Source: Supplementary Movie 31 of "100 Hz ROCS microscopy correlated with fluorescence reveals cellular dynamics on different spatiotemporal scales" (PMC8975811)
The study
The authors develop rotating coherent scattering (ROCS) microscopy, a fast label-free method using laser light scattered by the sample, and try it on several kinds of living cell. One test concerns LecA, a lectin of the bacterium Pseudomonas aeruginosa that binds the glycolipid Gb3 on host cells.

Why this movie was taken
It belongs to the LecA experiment. A living human H1299 lung carcinoma cell was given Cy5-labelled LecA (5 µg/ml). The single grey panel is the ROCS signal on a logarithmic intensity scale; brighter means more scattered light. It is not specific to any molecule, and Cy5 fluorescence is not shown. Illumination is total internal reflection, reaching about 0.2-0.3 µm from the coverslip, so mainly the outer cell cortex is imaged. Rate 100 frames per second, 10 ms each; printed clock 0.00 to 4.99 s. The paper shows 5 and 11 min after LecA addition; which one this is is not stated. No scale bar.

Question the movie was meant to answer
What, if anything, moves at or near the membrane of a LecA-treated cell over milliseconds to seconds, where, and in what manner?

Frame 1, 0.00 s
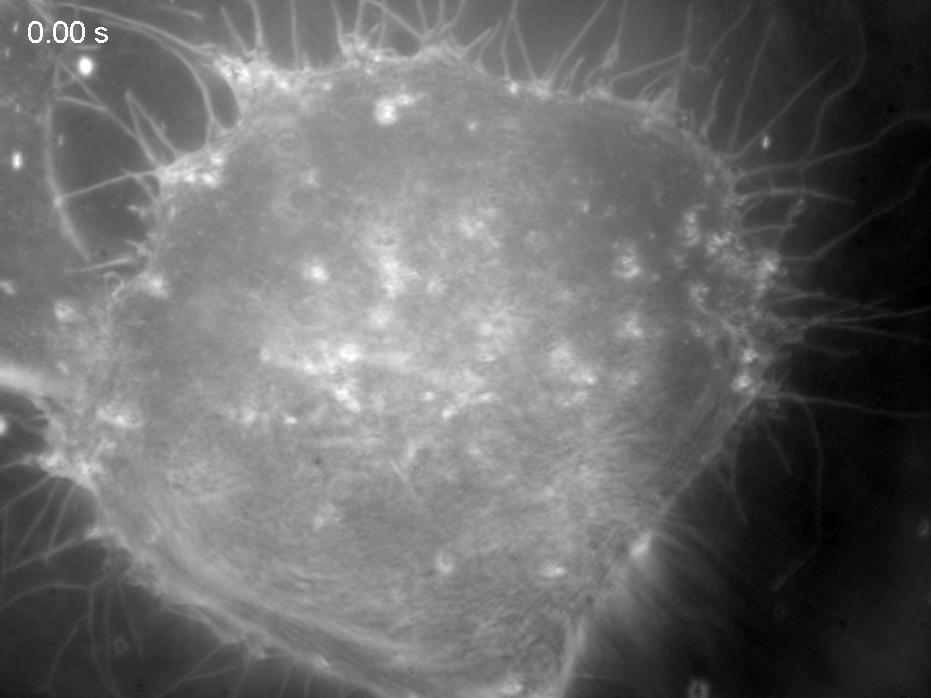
The adherent H1299 cell faces the coverslip with a plasma membrane backed by a thin actin cortex, and actin-bundled protrusions reach out from its margin. Gb3, a glycolipid, sits in the outer leaflet. LecA is a tetramer with four galactose-binding sites, so it can crosslink Gb3; in other work this clustering bends membrane inward and promotes uptake of lectin or bacteria without a protein receptor. Normally the membrane flickers thermally, vesicles jiggle and cortical actin turns over. The 100 Hz recording probes whether any such motion is visible after LecA, and on what timescale.

At this moment the cell is well spread and attached, with no blebbing or rounding. Thin filopodia or retraction fibres, which a still cannot tell apart, fringe much of its edge, and some span the gap toward a neighbouring cell. Long parallel bands along the lower margin are probably contractile actin bundles, and the fine streaks across the basal surface may be cortical filaments, although coherent scattering can also create texture. Bright clusters beneath the cell and at the margin could be vesicles, adhesions or membrane folds. Because the signal is not molecule-specific, none can be assigned to LecA, and one frame cannot show what is moving.

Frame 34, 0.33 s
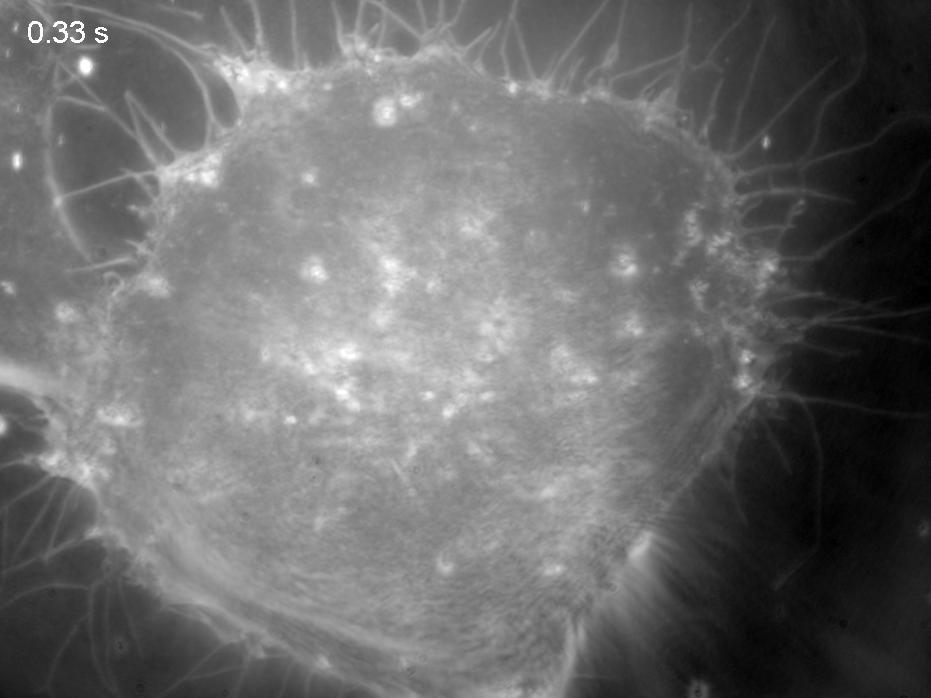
Within a third of a second, the cell's architecture holds still while its interior face against the coverslip keeps fluctuating. The margin, the filopodia or retraction fibres and the marginal bands stay in place. This is expected, because actin-driven extension in other cells, at roughly 0.1 µm/s or less, would advance a tip by only tens of nanometres here.

The fine streaks across the basal surface, especially toward the lower right margin, rearrange repeatedly without a consistent direction. Long-lived cortical filaments should not reshuffle this quickly, so much of this texture is probably interference that shifts as membrane, cortex or nearby cytoplasm moves by small amounts. That weakens my earlier reading of these streaks as filaments.

Several bright bodies change shape or brightness but stay near their original sites, and a faint ring appears near the left margin at about 0.28 s. They fit vesicles or organelles jiggling while confined or tethered, with some motion possibly in depth. One small body beneath the upper right part of the cell instead drifts about 0.2 µm toward the upper margin, at roughly 0.7 µm/s, so it may be a vesicle being carried. No inward membrane tubule is evident, and nothing distinguishes a LecA effect from ordinary thermal and active agitation.

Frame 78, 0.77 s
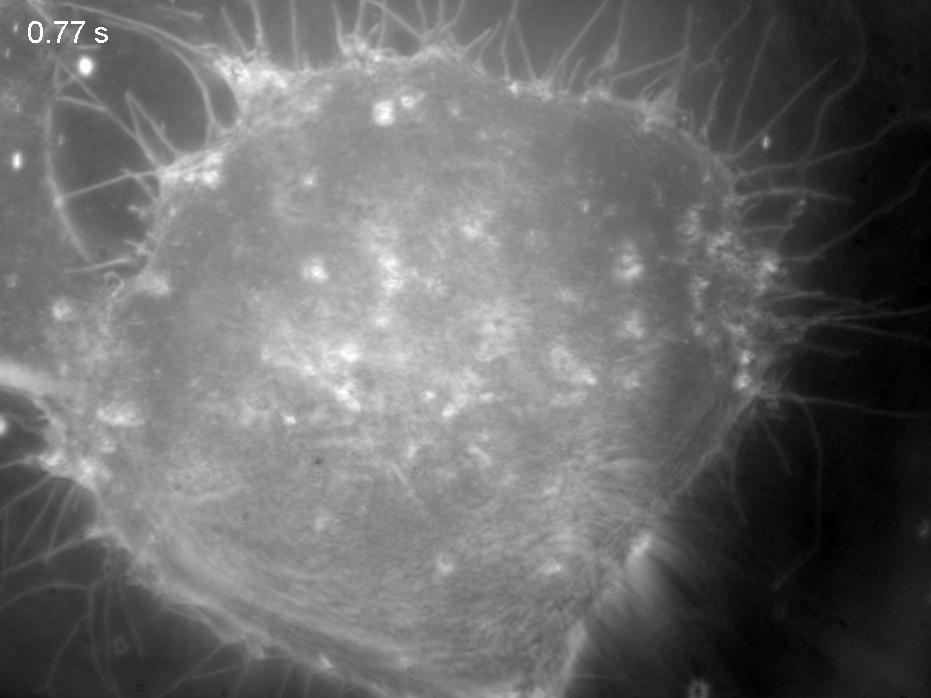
The cell begins to carry a few small bodies near its surface while most of what lies there only agitates: over another 0.44 s its margin, protrusions and marginal bands hold position. The small body beneath the upper right part of the cell keeps the same heading and covers nearly another 0.5 µm by about 0.6 s before it becomes hard to follow. Near the upper margin, a second small body, still until about 0.5 s, moves roughly 0.45 µm by 0.77 s, dimming on the way. Steady paths at about 1–2 µm/s fit vesicles carried by motors better than jiggling, although nothing here labels motor or cargo.

The larger bodies stay at their sites while their outlines shift between ring-like and lobed, which supports confinement or tethering for them. The ring near the left margin is lost from about 0.44 s.

Inside the lower right margin, curved bands come and go, while the fan of streaks beyond that margin varies in strength but stays rooted at the same bright edge structure. Curved fringes with no lasting position fit interference from scatterers moving slightly in depth better than cortical filaments assembling. That fan should likewise not be read as a protrusion.

No tubule is resolved, and without an untreated cell this motion cannot be attributed to LecA.

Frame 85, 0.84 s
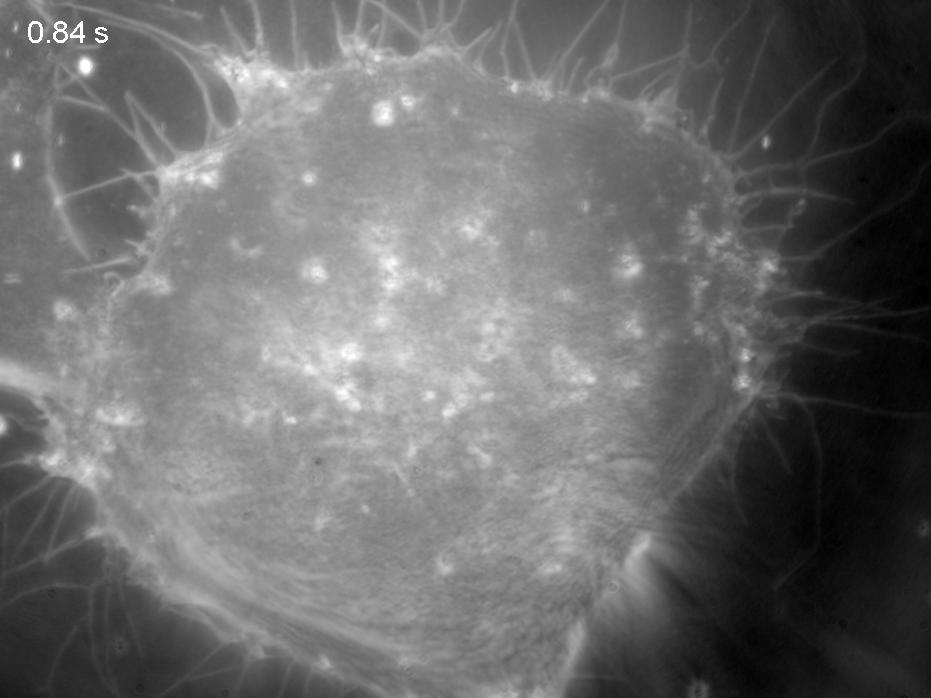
The cell's cortex and attachments hold for another 70 ms, but one body near its basal face comes back into the signal within that time. Near the left margin, a small crescent grows from a faint trace at 0.77 s to a clear arc by about 0.83 s, at the place where a ring was seen at about 0.3–0.4 s. A separate, larger ring-like patch closer to the upper margin stays visible throughout, so the two are different bodies. A vesicle or organelle moving slightly in depth beneath the left side of the cell would appear this fast at a fixed site, with changing interference as an alternative.

The crescent is not evidence of a LecA-induced membrane pit, since a defocused scatterer could look the same. Most larger bodies remain at their sites, supporting confinement. The fan beyond the lower right margin again changes contrast around a fixed root, while nearby protrusions neither extend nor retract.

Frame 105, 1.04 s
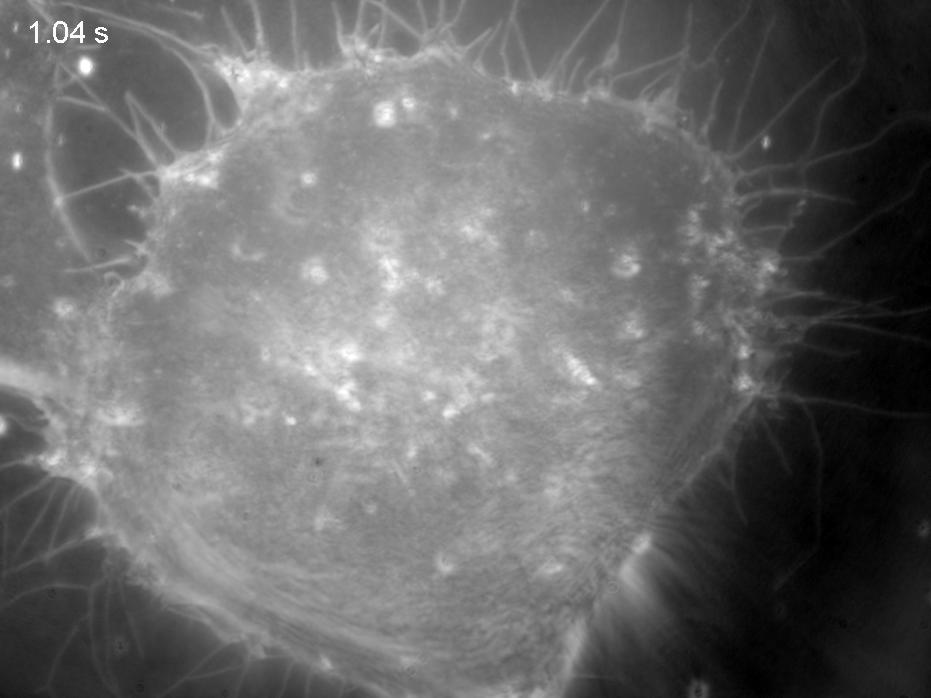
One cluster of scatterers beneath the cell's right-central region changes in a way that lasts, while the cell's architecture holds. At 0.84 s it is a broad, patchy group; from about 0.94 s it brightens into a compact oblique streak about 1.7 µm long, which persists to 1.04 s with fine cross-striations. It stays at its original site, so this is probably an organelle, perhaps a mitochondrion or a row of vesicles, tilting or settling by a fraction of a micrometre toward the membrane. Altered interference among unmoved neighbours could look similar, and the striations favour some contribution from it. A LecA-induced tubule is not supported, since no growth from a membrane origin is visible.

Beneath the upper left part of the cell, the crescent stays in view, flickering in brightness, and the larger ring-like patch beside it remains too. At the right margin, two bright bodies begin to separate from about 0.9 s, as the upper one shifts toward the upper margin. Near the upper margin, the small body that had been travelling slows to a halt by about 0.95 s, so it moves in runs and pauses. Inside the lower right margin, broad bands give way to finer texture, while nearby protrusions stay put.

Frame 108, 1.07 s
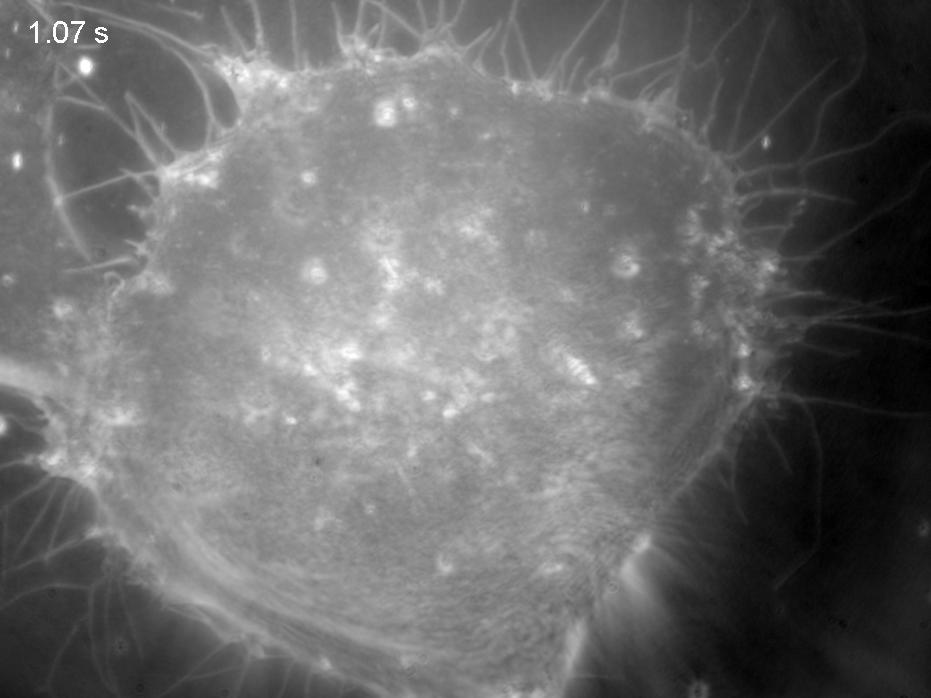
Over 30 ms the cell's framework stays still, but one scatterer beneath the upper left part of the cell largely drops out of the signal. The crescent near the left margin is still clear at 1.06 s, then loses most of its contrast within a single 10 ms step and leaves only a faint trace at 1.07 s. The larger ring-like patch nearby is unchanged, so the two do not behave as one body.

A fade this fast, with no visible sideways path, fits a small vesicle or organelle jiggling in depth. A displacement of roughly 0.1 µm could alter its interference enough, and thermal motion could probably supply that in 10 ms. Membrane pinching off after LecA is not supported.

The striated oblique streak stays at its site, favouring a tethered or slow body. Texture inside the lower right margin keeps reshuffling, while the protrusions and the fan's root hold.

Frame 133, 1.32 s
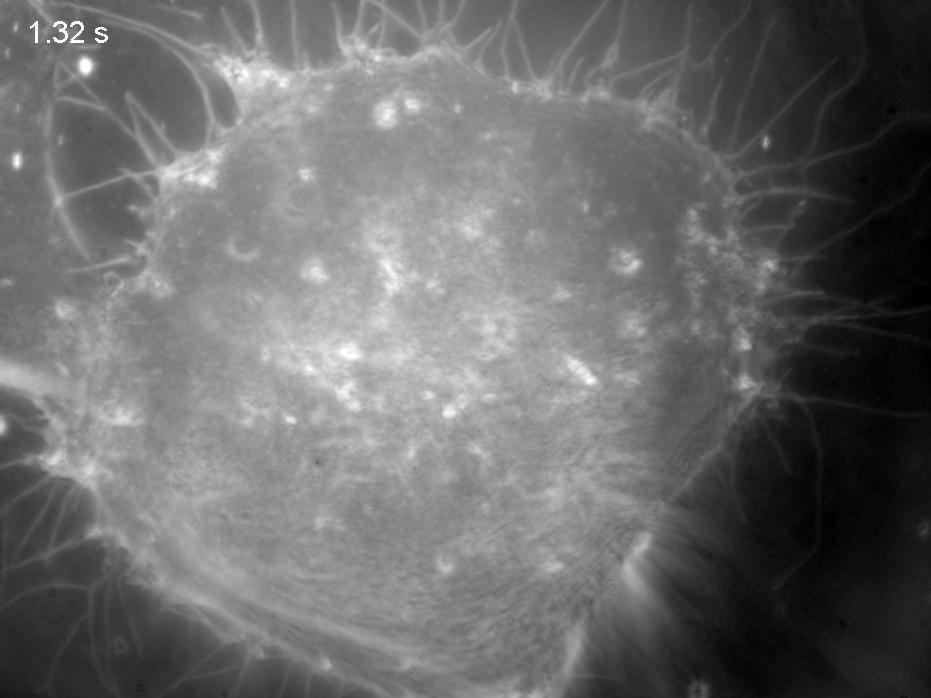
The cell shifts a bright body at its right margin while most near-surface bodies stay tethered. The upper of two bright bodies there moves steadily away from its neighbour, about 0.4 µm since 0.9 s and at up to about 1.3 µm/s. The lower one stays put, so this is not a whole-cell displacement. Transport of an organelle or pulling on a membrane fold by the cortex would both fit.

Beneath the upper left part of the cell, the crescent that had nearly faded at 1.07 s is back by the next frame, vanishes from about 1.16 to 1.23 s, and is distinct again at 1.32 s in almost the same place. A body that returns to its site was not lost, so this is probably a confined vesicle or organelle moving in and out of favourable scattering depth. This further weakens pinching-off as an explanation, although changing interference alone could also produce it. The striated oblique streak also stays put, now for roughly 0.4 s.

Inside the lower right margin, broad curved bands strengthen from about 1.2 s and converge near the fan's root, while the fan's rays sharpen outside. Bands and fan may therefore share a scattering source at that edge, such as thicker cytoplasm moving slightly. The cell edge does not advance, so this is not protrusion, and no tubule or LecA-specific event appears.

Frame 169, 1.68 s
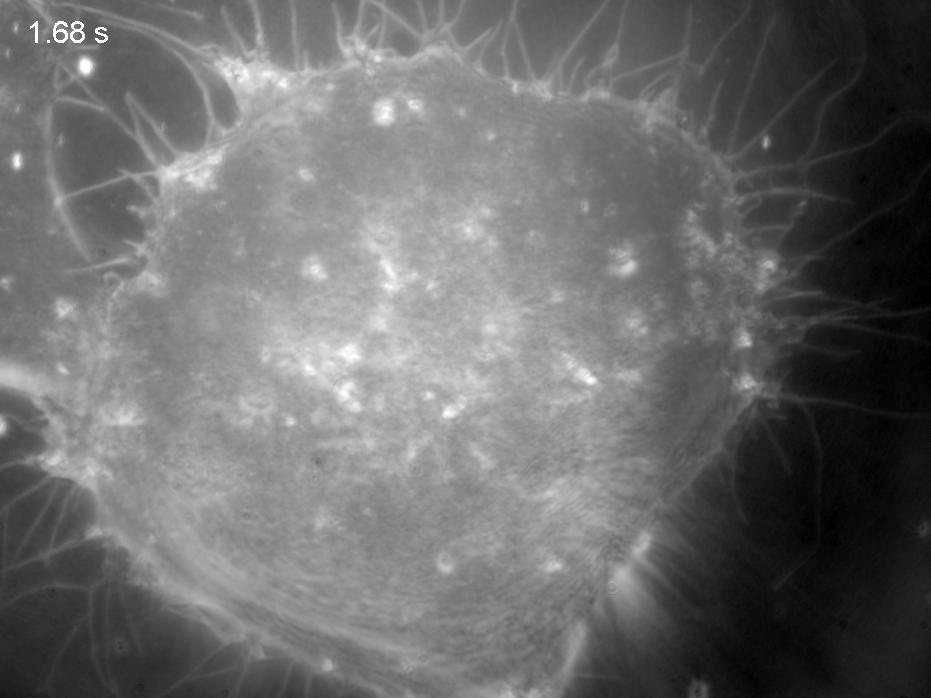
The cell keeps agitating most of its near-surface contents around fixed sites over another 0.36 s, while the bright body at its right margin slows after drawing away from its neighbour, adding only about 0.1 µm. The oblique body beneath its right-central region loses its compact form: the end facing the lower right margin stays bright while the other end thins and breaks into fine striations. Neither end travels, so a tethered organelle tilting slightly away from the membrane is plausible, as is altered interference among unmoved neighbours. The upper-left crescent stays visible, flickering, until about 1.64 s and is mostly lost by 1.68 s, consistent with repeated excursions in depth rather than a one-way uptake event.

Inside the lower right margin, broad bands weaken by 1.44 s, return around 1.50–1.62 s, then give way to finer texture. This suggests fluctuation over roughly 0.1 s, not filament growth. Since the fan stays strong while the bands fade, my suggestion of a shared scattering source is weakened. The cell edge and protrusions hold, and nothing here isolates an effect of LecA.

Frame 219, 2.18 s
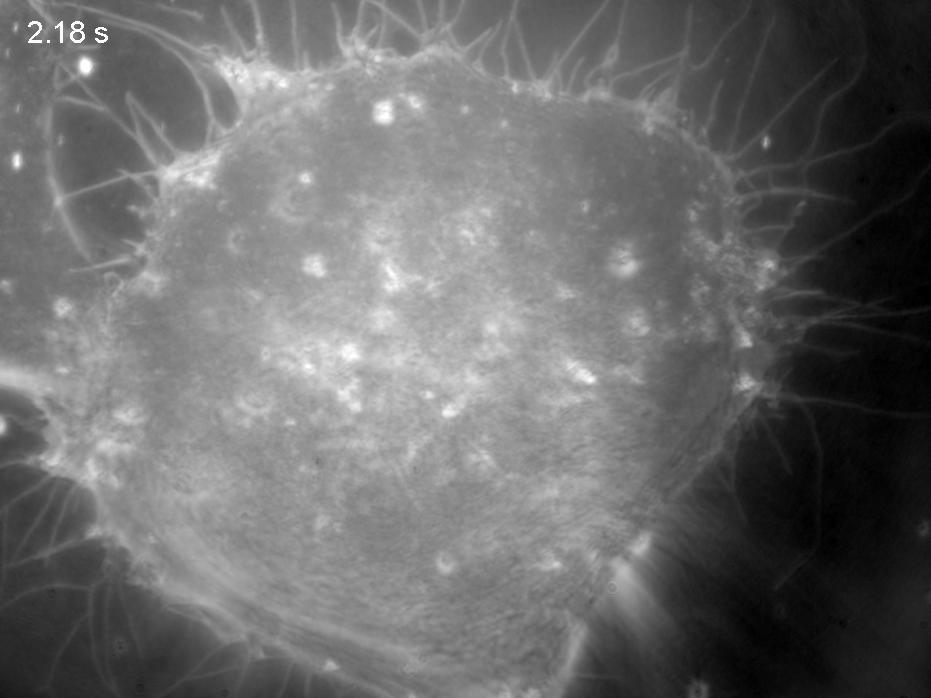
The cell resumes carrying one small body near its upper margin while most others keep to their sites. After a pause of more than half a second, that body brightens around 1.8 s and travels about 0.65 µm by 2.18 s, turning toward the upper margin and reaching roughly 1.5 µm/s. A pause, a run and a change of heading are typical of motor-driven vesicles in other cells. That is the likeliest reading here, though cargo and motor are unlabelled.

Beneath the upper left part of the cell, the large ring-like patch strengthens at its old site, and the crescent is back by about 1.85 s, also near its earlier position. Vesicles or organelles held by cortex or cytoskeleton and moving slightly in depth would behave this way, as would changing interference around fixed scatterers. At the right margin, the separated pair comes to rest about 1.6 µm apart.

The oblique right-central body regains a striated form around 1.93 s, then looks shorter and more compact by 2.18 s without leaving its place. Its thinning at 1.68 s was therefore fluctuation, not a lasting tilt.

Near the lower right margin, bands and fan rays keep changing while the cell edge and protrusions hold. No tubule or motion specific to LecA is resolved.

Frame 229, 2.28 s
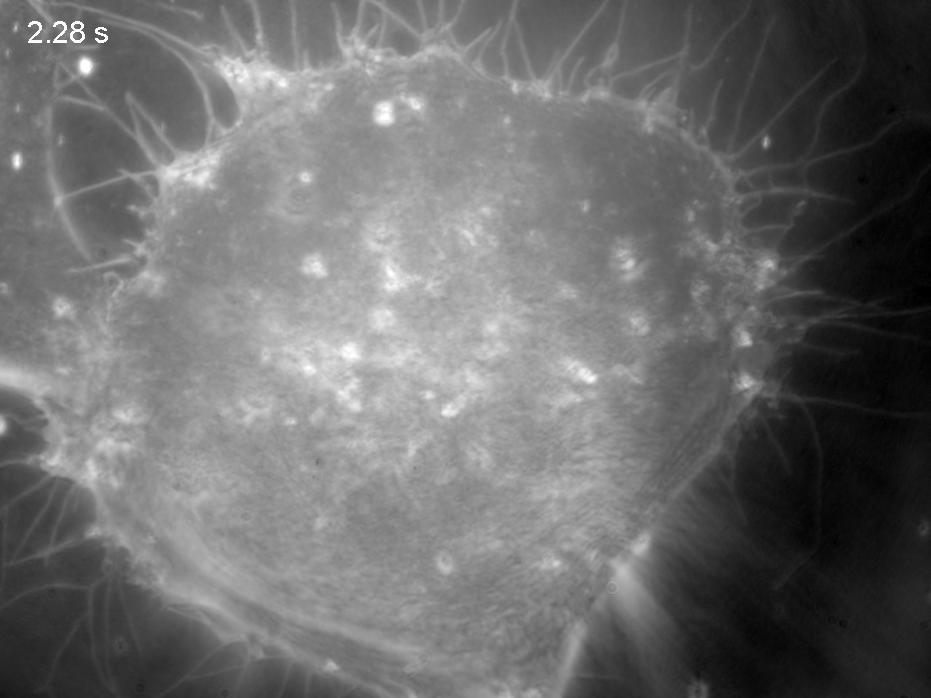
The cell's framework holds for another 100 ms while one small body near its upper margin continues its run, covering about 0.2 µm more toward that margin. Elsewhere bodies near the basal face fluctuate at their own sites. The upper-left crescent fades from view again and the ring-like patch beside it weakens slightly, as expected if confined bodies repeatedly shift in depth. A larger body beneath the upper right part of the cell changes from a rounded spot to an elongated form, with a faint wing extending from its lower side, without leaving its place. Such a change favours interference among closely spaced scatterers over a vesicle dividing or a tubule growing. The oblique right-central body stays bright and fixed.

Along the lower left margin, the broad bands become slightly more sharply separated while the cell edge stays put. Actin bundles would hardly reorganise in 100 ms, so my reading of these bands as contractile bundles needs qualifying: interference probably contributes to their contrast. Streaks inside the lower right margin also reshuffle, but nearby protrusions neither extend nor retract, and no LecA-specific motion is resolved.

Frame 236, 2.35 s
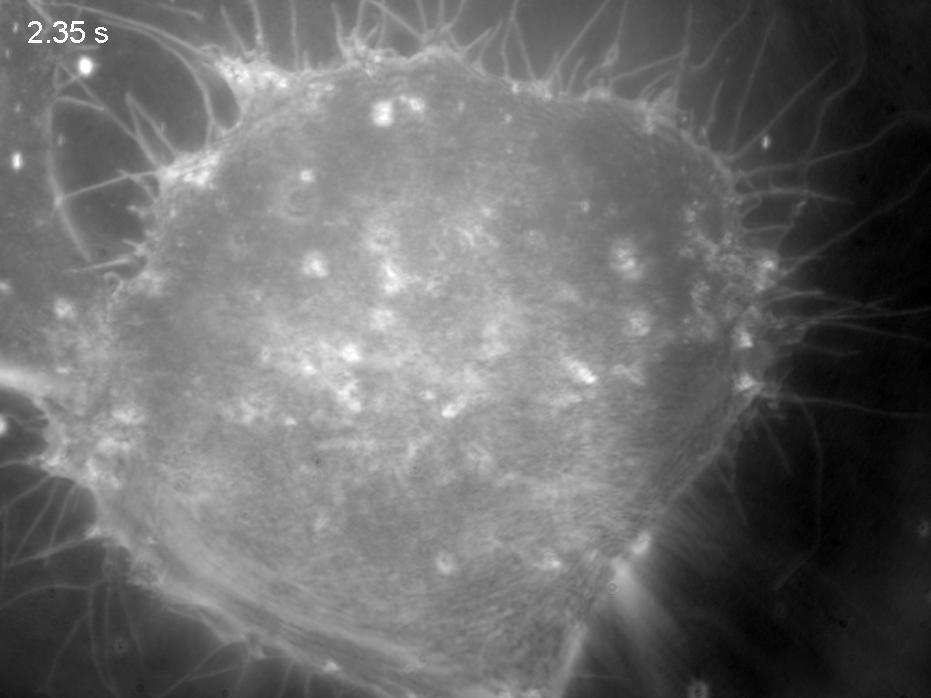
The cell keeps its framework and most of its near-surface bodies in place for another 70 ms, while the small body travelling near its upper margin slows, advancing only about 0.1 µm more. The upper right body that became elongated at 2.28 s broadens again, but its faint wing is still present at 2.35 s at the same site. The wing neither lengthens nor moves off, which still fits shifting interference among closely spaced scatterers better than division or a growing tubule. Beneath the upper left part of the cell, the ring-like patch keeps its outline while the crescent stays faint, so the two again fluctuate separately.

The lower left bands blur back together with no movement of the margin, in keeping with interference adding to their contrast. Inside the lower right margin, fine streaks reshuffle from one 10 ms frame to the next without a lasting direction, probably from small movements of membrane, cortex or cytoplasm. The oblique body, the fan's root and the protrusions hold, and no uptake or LecA-specific motion is resolved.

